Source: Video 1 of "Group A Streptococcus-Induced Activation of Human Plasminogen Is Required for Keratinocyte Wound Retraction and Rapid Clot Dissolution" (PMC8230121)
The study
The authors scratch layers of HaCaT human keratinocytes with a 27 g needle, add bacteria and/or plasminogen (hPg), and film the wound live. From earlier work, the GAS surface protein PAM binds hPg, and secreted streptokinase converts it to the protease plasmin.

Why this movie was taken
It is the condition with both bacteria and hPg; other movies show each alone, plasmin alone, or mutant bacteria. Cells received GAS strain AP53R+S- (5 bacteria per host cell; a necrotizing fasciitis isolate with a mutated CovS sensor) and 7 µg/ml hPg. Single panel, greyscale transmitted light (the paper mentions DIC for the wound layer), no fluorescent marker, 20x objective, 37°C, 5% CO2. The scratch runs roughly top to bottom between two cell areas. One image every 10 min for 10 h; clock at top left, scale bar 100 µm. The first frame supplied reads 10 min and the last reads 0 min, so the clip probably loops; follow the printed clock.

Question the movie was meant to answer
With both GAS and hPg present, do the wound edges and the scratch width change over 10 h, and if so, when and how?

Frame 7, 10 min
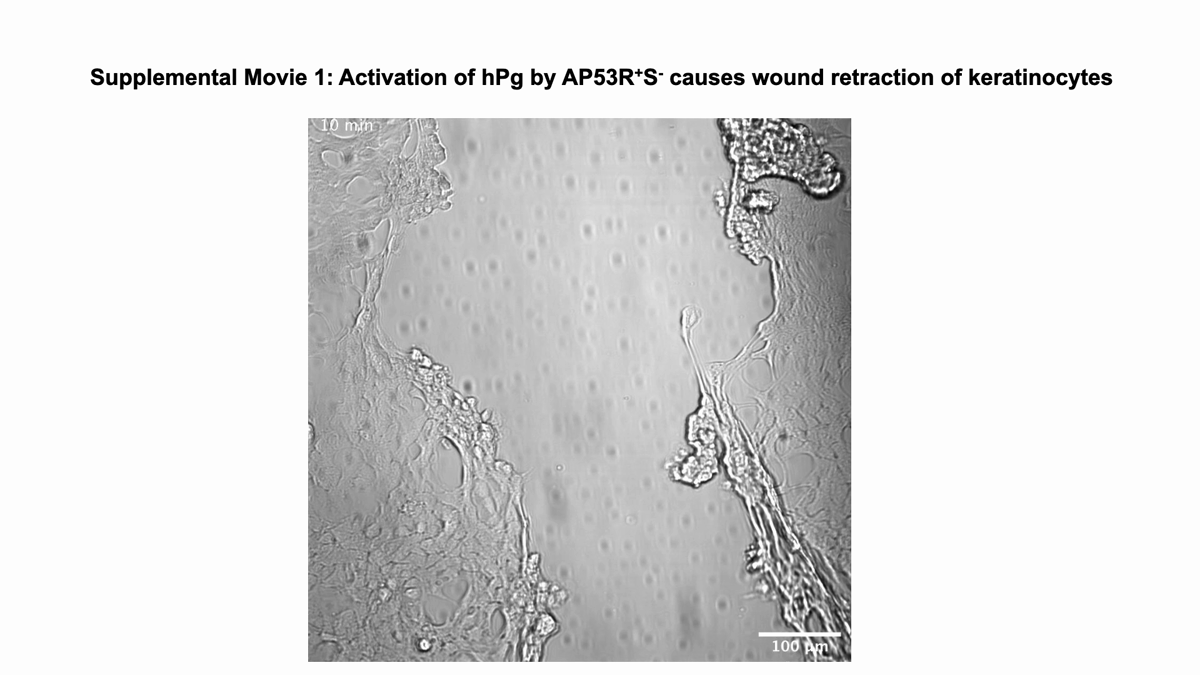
The wounded tissue is a sheet of HaCaT keratinocytes, held together by cell–cell junctions and anchored to the dish by integrins bound to matrix. In other work, such sheets normally close a scratch because edge cells extend lamellipodia and pull their followers along, while proliferation adds cells more slowly. Here GAS could alter that balance: PAM captures hPg on the bacterial surface and streptokinase activates it to plasmin, which could cleave matrix or adhesion proteins. Limited proteolysis might free cells to migrate, whereas stronger loss of anchorage would let the sheet's own contractile tension pull the edges back. The movie tests which outcome prevails.

At 10 min the wound is open and the sheet is still largely spread on both sides. The cell-free gap varies from roughly 200 to 500 µm, with no cells bridging it. Needle damage probably explains the clumps of rounded or folded cells along both margins. On the lower right, cells lie in taut, elongated bundles along the edge, and one thin strand with a bulbous tip juts into the gap, suggesting torn, tensioned tissue rather than migration. Small openings already interrupt the sheet behind the edges. Neither bacteria nor plasmin activity can be identified here, and one frame cannot show which way the edges are moving.

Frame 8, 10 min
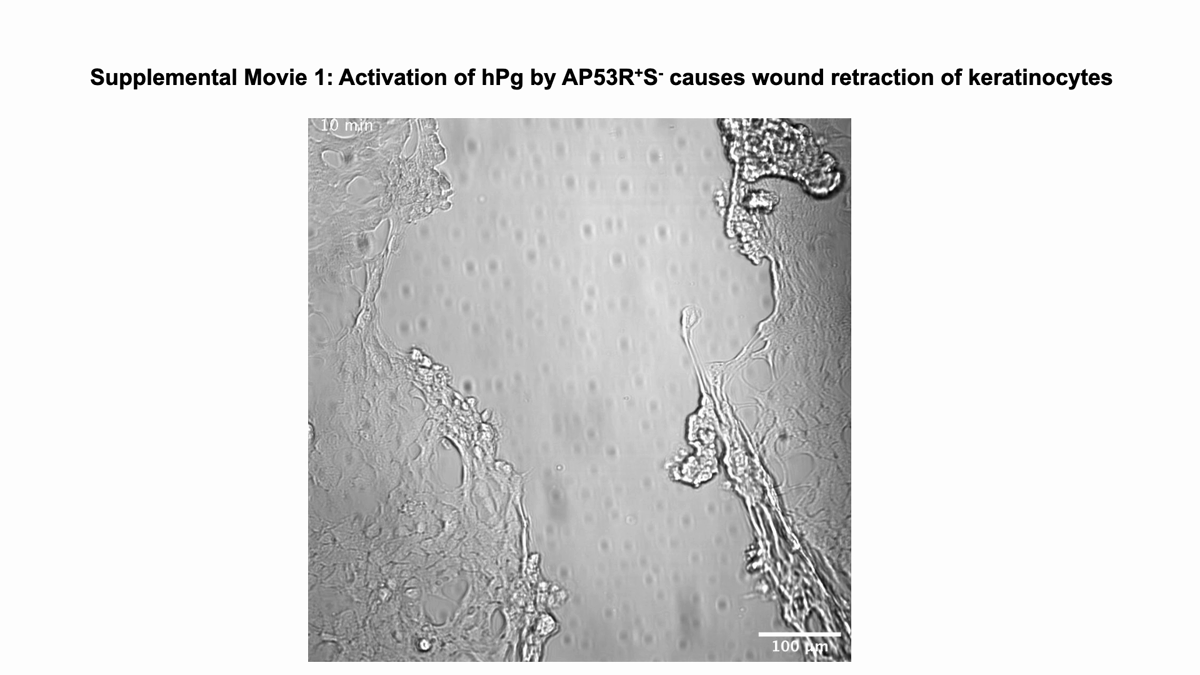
The keratinocyte sheet shows no change here, because both frames carry the same 10 min clock and record the same moment. Both margins, the rounded clumps along them, the bulb-tipped strand and the openings behind the left edge all coincide, so no biological time has passed in which cells could migrate, retract or detach.

This tells us nothing yet about whether plasmin is forming or whether adhesions are holding. It does give a fixed baseline: the left margin is still attached, with a narrow, stretched cord of cells linking its upper and lower parts. If anchorage to the matrix weakens later, such thin, probably tension-bearing places may be among the first to shift or give way. If migration wins instead, flat lamellipodia should spread from the edges into the gap.

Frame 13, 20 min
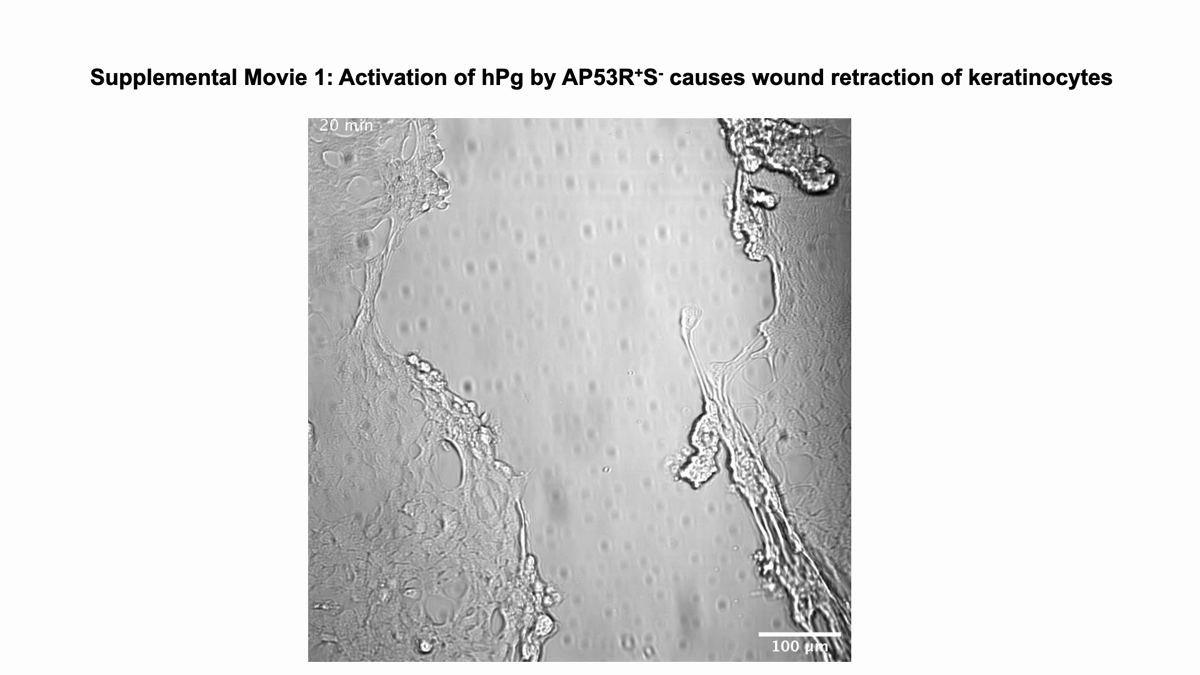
The loosened keratinocytes along the wound are pulling together, while the sheet behind them stays anchored. The folded flap at the upper right and the clump hanging beside the taut bundles both become more compact, drawing in by roughly 10 µm in places, and the rounded cells along the left margin also tighten slightly. These cells still cohere as they shrink together, so their cell–cell junctions are probably holding while actomyosin contracts tissue that the needle had already freed from matrix.

The main margins barely move: the narrow left cord, the taut right bundles and the arch of cells between the bundles and the upper flap all remain in place. The strand keeps its length, although its bulbous tip broadens a little, and no broad lamellipodia enter the gap. Neither closure nor general retraction is therefore under way. Such local tightening is probably ordinary recoil after scratching, because loose clumps compact in the same way in the companion wounds given hPg without bacteria, or hPg with bacteria lacking streptokinase. Plasmin need not be involved yet.

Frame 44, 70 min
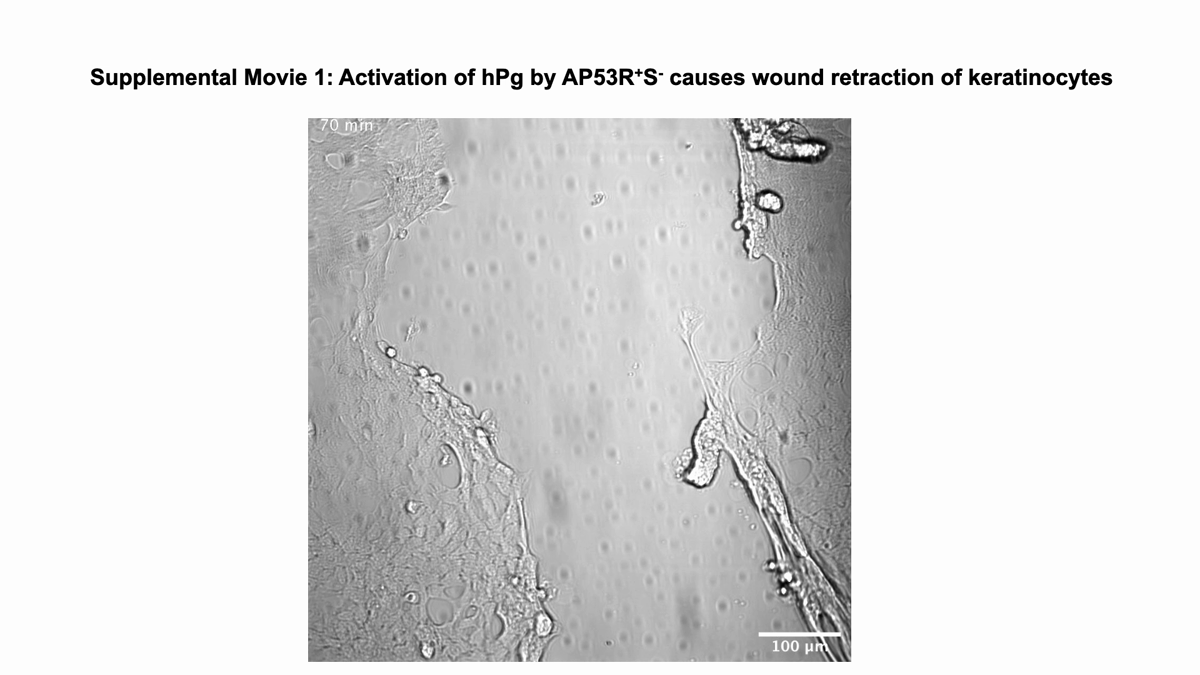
Over these 50 minutes the wound-edge keratinocytes separate into two behaviours: cells still gripping the dish flatten against it, while cells the needle freed keep contracting. The rounded cells at the upper left margin settle into a smoother, thinner edge. The left cord and the arch above the right bundles also lose their thick, refractile outlines, and the rounded openings behind the arch become clearer. Integrin adhesions are therefore probably still working, letting damaged cells re-spread. The strand's tip opens into a thin fan without shortening, so it is probably attached to the dish.

By contrast, the upper right flap draws into a dense, smooth-edged mass, mostly by 40 min, and the small clump below it rounds up. Poorly anchored cells that still cohere would do this under actomyosin tension.

The main margins hardly move, so the gap neither closes nor widens. If plasmin is forming, its proteolysis has not yet visibly released the sheet.

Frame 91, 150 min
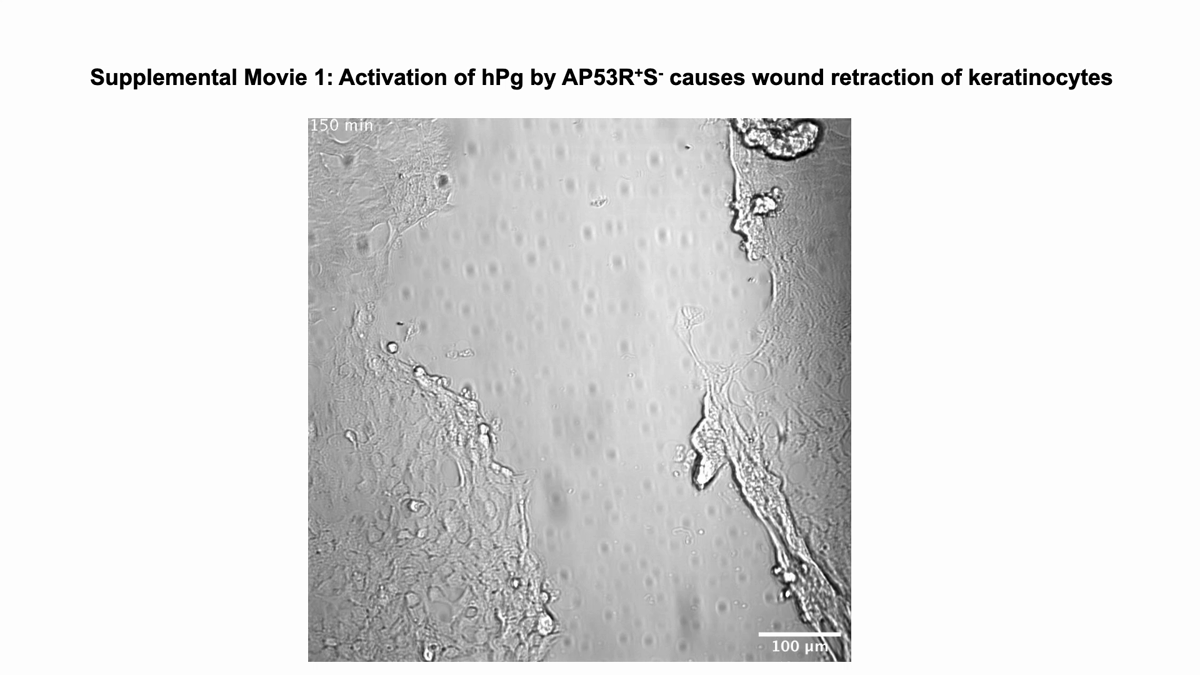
The attached keratinocytes begin to spread slowly into the gap, while cells behind them rearrange. Along the upper part of both margins, flat cells edge forward by roughly 5–10 µm between 70 and 150 min, as re-anchored cells starting to close a wound would. On the right, the cells of the arch pull into one smooth concave edge, mostly by 110 min, with the fan-tipped strand still in place. Such a curve suggests a contractile actomyosin cable strung between anchored points, though this contrast cannot show actin. The openings behind the left margin narrow, probably because neighbouring cells spread over them, whereas the main opening behind the arch persists, though faintly. The right bundles loosen and broaden toward the sheet.

The poorly anchored tissue is now fraying. Small round bodies collect beside the hanging clump as it narrows, and by 150 min the flap and the small clump lose their smooth outlines and turn knobbly. Blebbing, cell death or weakening junctions could each explain this; plasmin might contribute. Cell outlines also sharpen in the lower left sheet, perhaps an early loosening, but focus could mimic it. Overall the gap narrows only very slightly.

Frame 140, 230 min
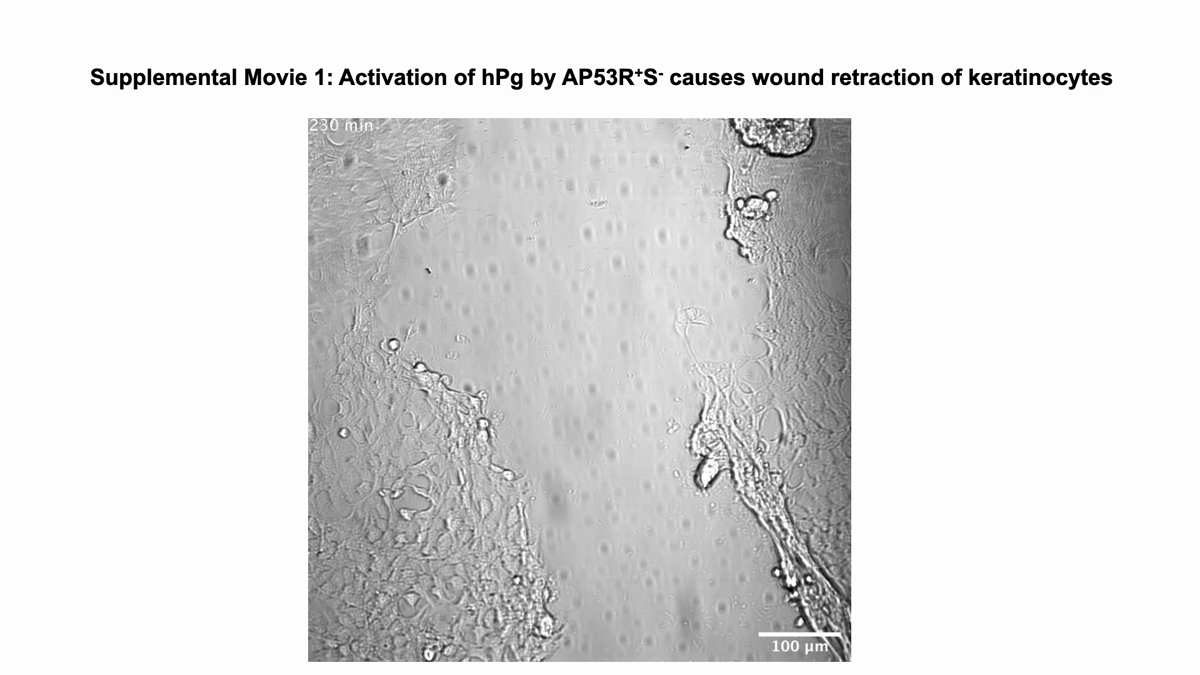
The keratinocyte sheet is now loosening from within while its upper margins still creep forward. Flat cells at the upper left patch and beside the upper right clump advance roughly another 10 µm, the right side stopping at about 200 min, so some edge cells still grip and spread. Behind the right bundles, rounded and oval outlines appear early and are clear by about 200 min, with at least one looking like a true opening. In the lower left sheet, sharper cell outlines and gaps extend toward the wound edge. Focus alone is therefore a weaker explanation than before: cells are probably losing grip on the dish or on one another.

The arch loses its smooth curve and becomes scalloped by 230 min, as expected if tension is no longer shared evenly along the edge. The upper flap and small clump round up further, and the hanging clump shortens, yet the fan-tipped strand remains anchored.

The gap narrows slightly near the top and hardly changes elsewhere. Plasmin cleaving adhesions or matrix would fit the loosening, but bacterial toxins or wound stress could also produce it.

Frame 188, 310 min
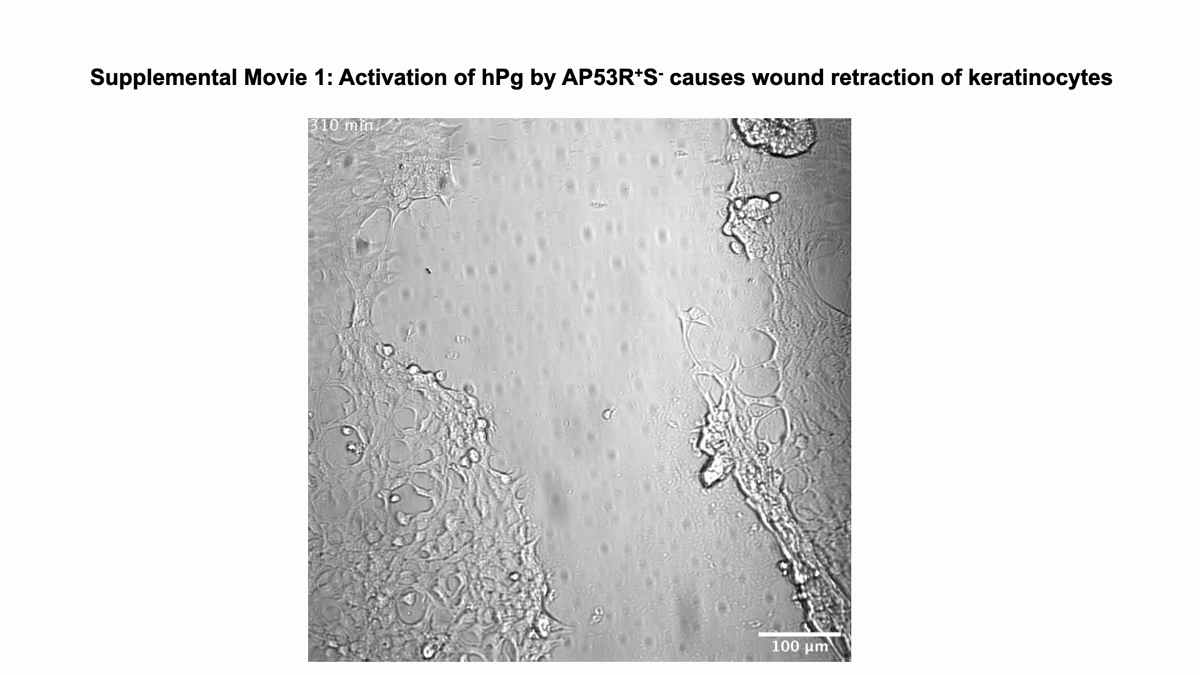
The keratinocyte sheet is turning into a net, as loosening that began inside it now reaches the margins. On the right, the scalloped arch thins from about 250 min into narrow cell strands around large rounded openings. Similar openings enlarge in the lower left sheet, one forms beside the upper left cord, and a broad curved edge appears behind the upper right margin by 310 min. The strands stay linked, so many junctions probably hold while matrix anchorage fails, and tension rounds the holes. Plasmin cutting matrix or adhesions would fit, but rounded holes also open in companion wounds with hPg alone or with bacteria lacking streptokinase, so the net by itself does not report plasmin.

Some cells still grip the dish: the strand's fan shrinks to a compact tip without moving back. One cell between the openings rounds up by about 260 min, is replaced by two touching round bodies at 300 min, and flattens again by 310 min. It probably divided, so cells in the loosening net are still cycling.

The slight forward creep of the upper margins has stopped and begun to reverse, and the overall gap changes little apart from lost cell cover along the arch and cord. Fine rod-like specks now dot the gap floor and could be bacteria.

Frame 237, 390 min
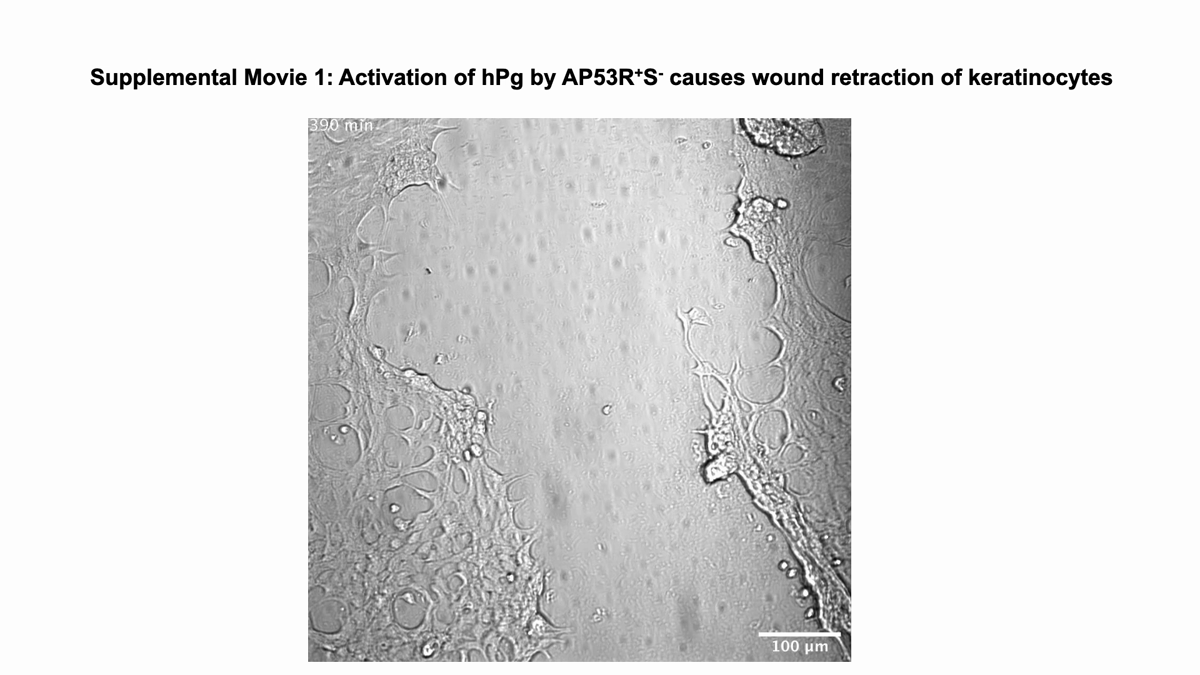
The wound margins have begun to give way, as the netted keratinocyte sheet breaks open where its openings meet the gap. Thin strands that enclosed the upper opening in the right arch have gone, leaving a notched margin, and a new concave edge forms between the arch and the ragged clump below the upper flap, which draws back into the sheet. On the left, the upper patch recoils into a compact shape, the cord narrows, and the lower margin frays into thin loops. The retreat is gradual and local, roughly 10–30 µm, so the gap widens only in places.

This pattern suggests that tension within the still-linked cells now outpulls their weakened grip on matrix. Along the lower right, the bundle tightens and draws back while rounded cells are left at its edge, so some junctions have failed too. Plasmin cutting matrix or junctional proteins fits the slow spread, but toxins could act alongside it. The anchored strand has not moved, so adhesion loss remains patchy, and no cells migrate into the gap.

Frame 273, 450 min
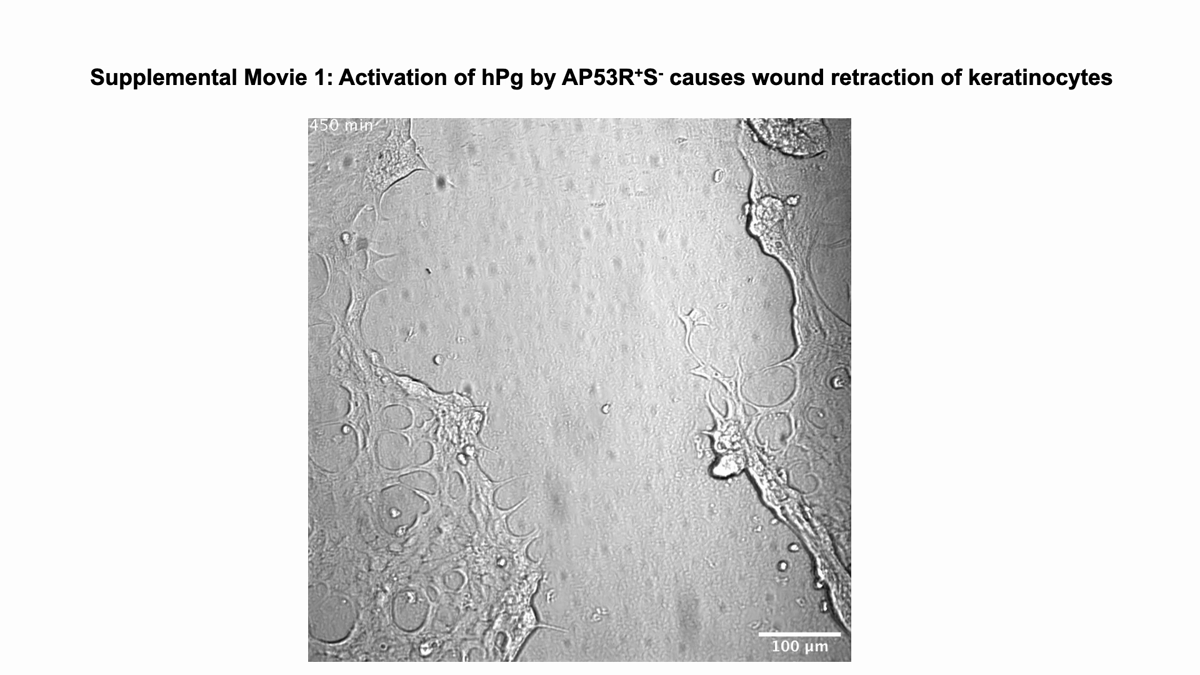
The keratinocyte sheet is now retracting along much of both margins, as anchored points that pinned the edge let go. On the right, the cusp between two concave arcs shrinks gradually. Between 440 and 450 min it slips back, as does the pointed corner of the ragged clump below the upper flap, leaving one smooth, thickened edge set back roughly 20–25 µm. Slow weakening followed by a fast slip suggests a few remaining adhesions carried the load until contractile tension broke them. The smooth curve then implies that the linked cells share that tension again.

The lower right bundle tightens and draws back, leaving rounded cells behind. On the left, the upper patch recoils and the lowest margin pulls in, with a thin spike still extending into the gap, probably a retraction fibre on a surviving attachment.

The gap is therefore clearly wider in several places. Plasmin weakening matrix anchorage would fit, though toxins are not excluded. The fan-tipped strand still holds, so detachment remains patchy.

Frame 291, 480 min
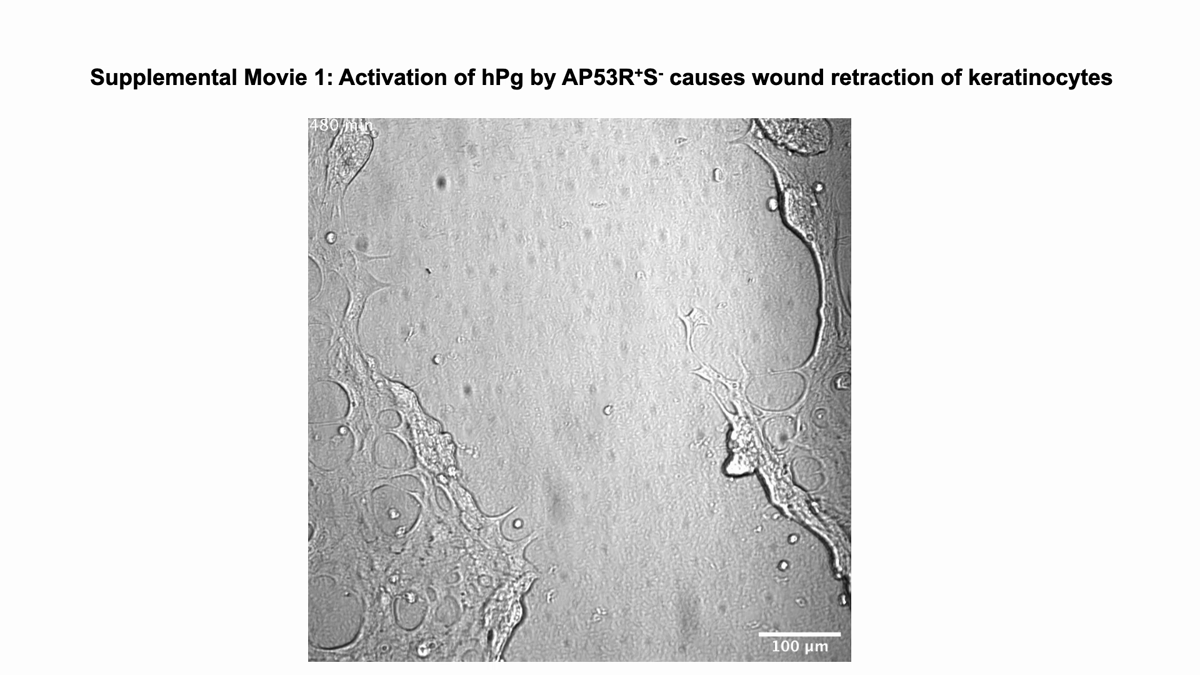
The keratinocyte sheet is now retracting faster on both sides, because contractile tension keeps breaking the points that still held. On the right, the smooth edge draws back a further 30 µm or so, carrying the clump below the upper flap with it. On the left, the shoulder of cells facing the lower bundle collapses by roughly 50–60 µm into a thick cord. The upper left patch holds until 460 min, then snaps into a compact mass by 470 min, repeating the slow-weakening, fast-slip pattern. Level with the clump on the lower bundle, the gap widens from about 270 to 330 µm.

The cells also change how they hold on to one another and to the dish. The fan-tipped cell keeps its place while its stalk to the bundle thins to a hair-fine tether, so its link is stretched but not clearly broken. Specks, probably membrane remnants, stay on the dish where the clump on the lower right bundle stood, so some contacts outlast the cells pulling on them. Patchy plasmin proteolysis would fit, with toxins still possible, but this movie alone cannot distinguish them. No cells advance to reclose the wound.

